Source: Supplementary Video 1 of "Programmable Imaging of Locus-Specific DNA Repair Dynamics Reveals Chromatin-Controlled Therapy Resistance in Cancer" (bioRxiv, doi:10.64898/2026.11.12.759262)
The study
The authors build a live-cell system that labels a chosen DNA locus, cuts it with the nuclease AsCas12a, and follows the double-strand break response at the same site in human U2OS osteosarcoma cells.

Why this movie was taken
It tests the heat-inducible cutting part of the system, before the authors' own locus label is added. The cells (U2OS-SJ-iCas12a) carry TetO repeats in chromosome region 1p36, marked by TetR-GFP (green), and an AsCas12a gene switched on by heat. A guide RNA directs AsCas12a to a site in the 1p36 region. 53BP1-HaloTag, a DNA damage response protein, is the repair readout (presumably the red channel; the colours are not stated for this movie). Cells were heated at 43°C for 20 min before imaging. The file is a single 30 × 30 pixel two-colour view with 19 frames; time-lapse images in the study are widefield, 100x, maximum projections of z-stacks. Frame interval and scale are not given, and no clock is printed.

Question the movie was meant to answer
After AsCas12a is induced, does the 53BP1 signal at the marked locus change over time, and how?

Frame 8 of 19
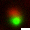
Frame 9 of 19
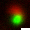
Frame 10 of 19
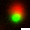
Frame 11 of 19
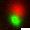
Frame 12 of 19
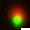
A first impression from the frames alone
53BP1 load changes in steps, roughly one level, then about twice that, then back toward one, as if a second break joined and one was resolved. Seen: 53BP1 is fairly level to frame 8, rises in frame 9, jumps in frame 10 to about twice its frame 8 total, stays high to frame 15, then falls over frames 16-17 to a little over half its maximum and holds. Established: a replicated locus has two sister copies, and a nuclease that stays active can cut each copy or recut repaired DNA. Inference: the two levels could be one and then two damaged copies, followed by resolution of one. The end state fits loosely, because the array is then two-lobed with 53BP1 mainly over one lobe. Against it: the first level is not flat (it dips by about a third in frames 3-4), this is one locus in widefield projection, and gradual spreading or a focus change could mimic steps.

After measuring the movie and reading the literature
Repair focus doubles, then shrinks, cause unclear
In one movie of one marked chromosome site, the patch of repair protein roughly doubled within two frames, stayed large for about six frames and then shrank; one patch that grows, moves and fades accounts for most of this, and whether a second DNA break came and went was not tested.

What cannot be tested comes first. The movie has one locus, no cell-cycle marker, no raw z-stack and no uncut control, so the number of breaks is unknown and the cause of the change is untested. The images of Supplementary Fig S5, which show this experiment, could not be opened.

What is seen is one rise and one fall at 1 locus. 53BP1 gathers beside the TetO array at 1p36, is steady over frames 5-8, rises in frame 9 and is about twice its earlier total in frame 10. It declines slowly to frame 15 and then drops to about 0.6 of the plateau. Array brightness and width are steady at the jump and few pixels clip, so gain, gross focus and saturation do not explain it.

Several measurements go against discrete levels. Two steps, a bent line and a smooth bump fit about equally; frames 9 and 16 are intermediate and frames 3-4 are low. Divided by red background, which drops between frames 11 and 12, the late signal is still 0.80 of the plateau. In a box centred on the array, approximating the authors' metric, it does not fall at all, partly because the domain moves toward the array.

The strongest spatial hint of a second component did not survive a test. Red gains three-fold on the right of the array and 1.4-fold on the left, but a single Gaussian that moves relative to the array gives nearly the same shares, and frame 8 merely scaled, shifted and blurred leaves 1.9% of frame 10 unexplained. Against my reading, the rise is abrupt, frames 15, 17 and 18 show two red peaks after deconvolution, frame 17 fits one Gaussian less well, and two unresolved domains could look like one blurred domain.

Growth and reshaping of one domain is therefore preferred, as inference. The nearest paper opened reports two-fold growth of 53BP1 foci in G2, in fixed irradiated cells, without invoking a second cut; others report growing and shape-changing foci. Weaker recruitment on replicated chromatin argues against a fixed load per sister. Traces at two other loci in the paper also swing about two-fold, and Video 2 changes 1.6-fold or more in 8 of 17 adjacent within-episode pairs, noise included. Video 2 does not repeat the doubling on a standing signal (0 of 1).

The authors report this movie only as recruitment and resolution. What remains new is one unexplained live example. Raw stacks of many loci with a cell-cycle reporter would decide: equal doublings in G1 would refute the sister account.

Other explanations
(1) Second break on a sister copy, later resolved, about 12%. For: near two-fold gain, return near the first level, two-lobed array at frame 19. Against: levels not flat; the spatial support, one-sided gain, is reproduced by one moving domain; two red peaks remain at 17-18 after the fall, where resolution of one break predicts one; recruitment is reported less efficient on replicated chromatin. Array green doubles, but gradually over 19 frames and with nuclear green background (0 to 21), so it does not date replication.
(2) Recutting of the same copy while an earlier domain persists, about 10%. For: the authors suggest multiple rounds in Video 2. Against: signal falls to low values between rounds there, not here.
(3) Joining of an unrelated neighbouring 53BP1 body, about 8%. For: red enters at the lower edge by frames 18-19; other nuclear foci are visible in Fig 3. Against: no separate body in the crop in frames 8-9. Arrival along z is not excluded.
(4) Imaging or display effect, about 5%. For: contrast-scaled file, background drop at frames 11-12. Against: green steady at the jump.

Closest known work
Nearest: PMC3905848 (passages opened): two-fold 53BP1 focus volume growth by 8 h in G2, absent in G1, BRCA1-dependent, proposed to cover the undamaged sister. Same: about two-fold growth. Differs: fixed irradiated cells, volume, slow, no later fall. Left as new: only one live example at a nuclease-cut locus of a rise within two frames and later partial loss, cause unknown.
PMC7555951 (passages opened): live 53BP1-GFP foci lasting after X-rays gain size and intensity. Differs: random breaks, population averages.
PMC12461648 (passages opened): amorphous 53BP1 foci change shape and have subcompartments; cites fusion and fission. Differs: no targeted cut.
PMC8046418 (passages opened): 53BP1 recruitment inefficient on replicated chromatin; weighs against equal load per sister.
PMC9340495, PMC13657629: search results only, not opened.
Source preprint: repeated rounds at another locus.

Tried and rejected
My earlier argument that a one-sided three-fold gain favours a second component was tested and withdrawn: one moving Gaussian gives nearly the same right-hand shares. Gain change or gross defocus, bleed-through (ratio 1.89 to 1.92), clipping and repeated frames were rejected as causes of the jump. Two-Gaussian fits lowered residuals in every frame, including early compact ones, and were unstable, so were not used to count lobes. Array doubling as a replication clock was dropped because green background rises in parallel. Not possible with these files: raw z-stacks, cell-cycle stage, more loci, uncut control. A first deconvolution run failed and was redone.

